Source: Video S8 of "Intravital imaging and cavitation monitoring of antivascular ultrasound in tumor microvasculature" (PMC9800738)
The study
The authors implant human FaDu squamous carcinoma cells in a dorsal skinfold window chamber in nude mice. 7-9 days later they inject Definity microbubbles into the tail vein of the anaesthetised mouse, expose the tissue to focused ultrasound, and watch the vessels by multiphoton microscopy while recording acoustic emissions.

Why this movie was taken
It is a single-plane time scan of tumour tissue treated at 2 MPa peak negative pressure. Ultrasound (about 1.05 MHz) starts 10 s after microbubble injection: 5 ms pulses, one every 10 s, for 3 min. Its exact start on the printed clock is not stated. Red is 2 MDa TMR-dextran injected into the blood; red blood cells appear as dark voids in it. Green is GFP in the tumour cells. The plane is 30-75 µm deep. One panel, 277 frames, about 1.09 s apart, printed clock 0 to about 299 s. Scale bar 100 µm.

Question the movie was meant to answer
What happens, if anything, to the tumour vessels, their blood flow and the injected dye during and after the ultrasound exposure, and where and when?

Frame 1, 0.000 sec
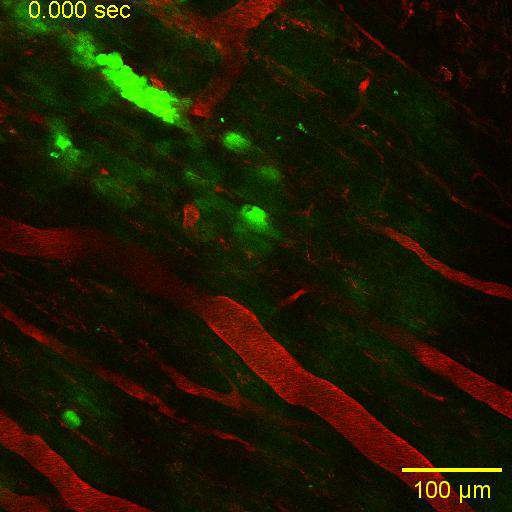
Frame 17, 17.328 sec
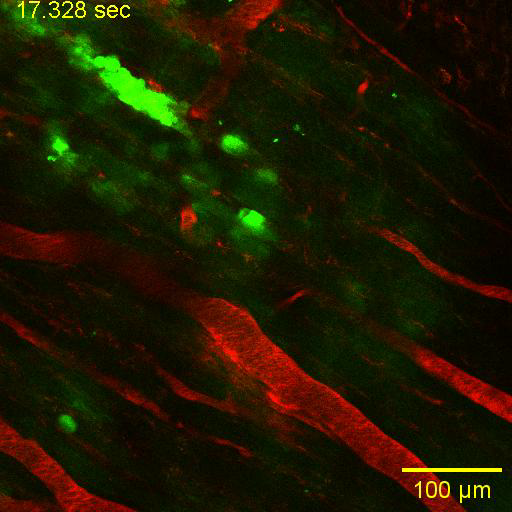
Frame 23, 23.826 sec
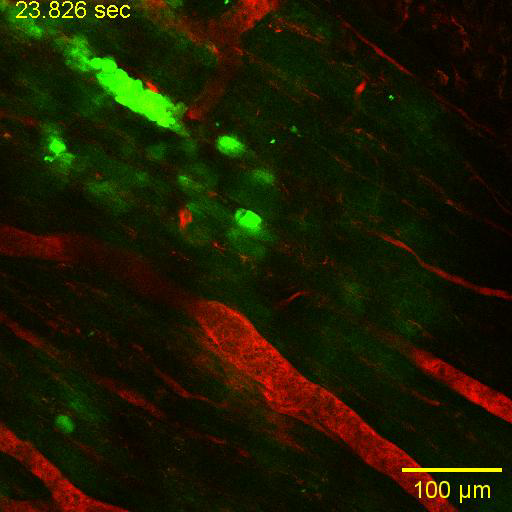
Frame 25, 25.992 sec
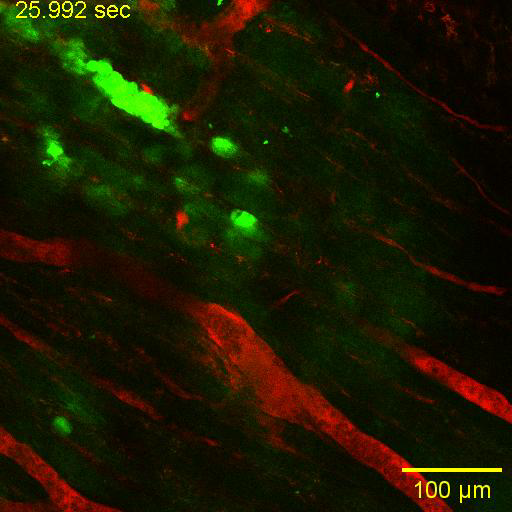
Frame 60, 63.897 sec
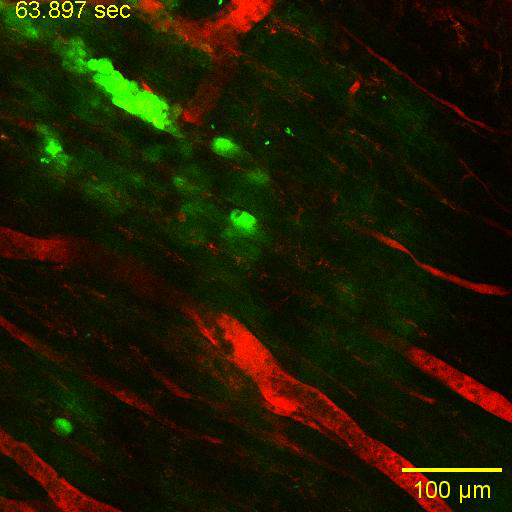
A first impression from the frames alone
Abrupt one-sided escape of 2 MDa dextran at two foci about 75 µm apart. Seen: the trunk wall is sharp at 14 s, and by 15.2 s dextran lies outside one flank in two bright patches with a haze between and beyond them. The opposite flank and the other large vessels stay clean. Established: dextran this large needs real gaps to cross quickly. Inference: a pulse acting on bubbles near one wall opened discrete tears. Having two foci on one flank of a roughly 37 µm vessel is unusual, because small vessels that confine a bubble are often expected to fail first. Side-branch mouths, wall curvature or bubbles gathered at one wall could set the sites.

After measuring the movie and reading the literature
One wide tumour vessel suddenly leaks on one flank
In one movie, large dye molecules escaped within about a second from one visible side of a single wide tumour vessel, forming one continuous streak with two bright spots about 70 µm apart, at a time that fits an ultrasound pulse; the authors already note a leak in this vessel.

What cannot be tested comes first. There is no depth stack, bubble or wall label, acoustic record for this animal, or its bubble-free baseline scan (the paper describes one). So the cause of the leak and the number of openings are inferred.

What is seen is one leak, in one trunk, in one movie. Tissue beside the trunk is flat for 14 frames, then the band on one flank triples in frame 15 (16 to 51 grey levels) while the opposite flank rises by less than one level. A new-dye count goes from zero in frames 9 and 10 to 2796 pixels in frame 15. Green does not change, and dye reaches the outer shell about two frames after the inner one, as escaped dye should. The opposite flank later creeps up by 4-5 levels, the lumen brightens by about 20%, and a patch by another trunk rises too. Some drift, focus or flow change is therefore mixed in, but is far smaller than the leak.

"Two foci" needs narrowing. Two maxima about 70 µm apart occur at 7 of 7 distances from the wall and in 9 of 9 frames, but the dip between them never empties, and at a fixed level the leak is one connected blob. I call it one continuous leak with two maxima, and give two separate breaches about 0.3-0.35.

Timing supports a pulse trigger, with limits. Row-level onsets in frames 14, 24 and 97 are 9.98 s and 89.8 s apart, fitting the 10 s train. Dye is outside at most 0.85 s after the first onset. However, just 3 of 18 comb positions show a whole-frame motion spike, no better than 31% of random phases, and two weak spikes fall after the train. Many pulses may simply move nothing visible; that is inference.

The exact pattern repeats in 0 of 5 other movies opened, mostly because none offers a clean isolated trunk. Sudden leakage is clear in 2 of 5 (S4, S5); S7 at 1 MPa shows none at the frames tested.

The source paper names the leak in its caption and shows what appears to be the same trunk's clot in Fig. 2F. It does not, in what I read, describe sidedness or two maxima. The nearest paper, PMC10945333, already reports mostly asymmetric wall deformation and leaks from vessels up to 70 µm at 2 MPa. What is left is the geometry and timing of one event, of low interest.

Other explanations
(1) One long breach, or one breach above or below the plane, with dye running along the wall: one connected blob and a streak parallel to the wall favour it; two lasting maxima from the first pass do not; about 0.55, needs a z-stack. (2) Dye in an overlapping or displaced small vessel: patches touch the trunk, are broad and spread outward, but small vessels nearby do shift with the pulse and add signal locally; about 0.04 as the whole explanation. (3) Focus change: lumen brightening of about 20% after the leak and the right-trunk rise allow some focus or flow change, but the lumen rises only about 4% in frame 15 while the flank triples; about 0.03. (4) Sidedness set by sideways radiation force: the ring is coaxial with the view, so the main push should be along depth; not measured; about 0.1. (5) Leak unrelated to any pulse: comb fit of the onset speaks against it; about 0.08.

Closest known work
Nearest: PMC10945333 (opened, passages): high-speed imaging in chick membrane. Same: wall deformations mostly local and asymmetric; bubbles pass the wall mostly within 0.5 ms; leaks in vessels up to 70 µm at 2 MPa; more than 38% of events within 100 µm of a branch. Differs: red cells and bubbles tracked, not dextran; no tumour; two maxima on one flank not found in passages read. PMC9800738 (source, opened): reports this vessel's leak as a focal disruption. PMC10887035 (opened, passages): tumour dextran leak near a lodged large bubble at a branch; different bubbles, seconds-long. PMC12680594 (opened, passages): brain drug spread in fixed tissue; no live leak sites. PMC7605868 (abstract only): one bubble deforming gel. Left as new: only the measured geometry and row-level timing of one leak.

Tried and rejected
Whole-frame comb test: not informative and does not support a pulse lock by itself (3 of 18, 31% of phases equal). An earlier automatic phase fit (frame 15.7) disagrees with the row-level onsets and was set aside because whole-frame energy lags the onset. Frames 43-44 gave a weak red-channel spike (1.12, 1.11) that row analysis did not confirm. A frame-15 raster cut as the cause of the first patch's sharp upper edge: rejected, the edge stays in frame 16. S2 and S6 difference maps: unusable for sidedness because of motion. "Wide vessels rarely fail": not supported as unusual, since 11 such vessels leaked at 2 MPa and chick vessels up to 70 µm did. New-dye counts at frames 24 and 98 coincide with large displacement and cannot be read as leaks.

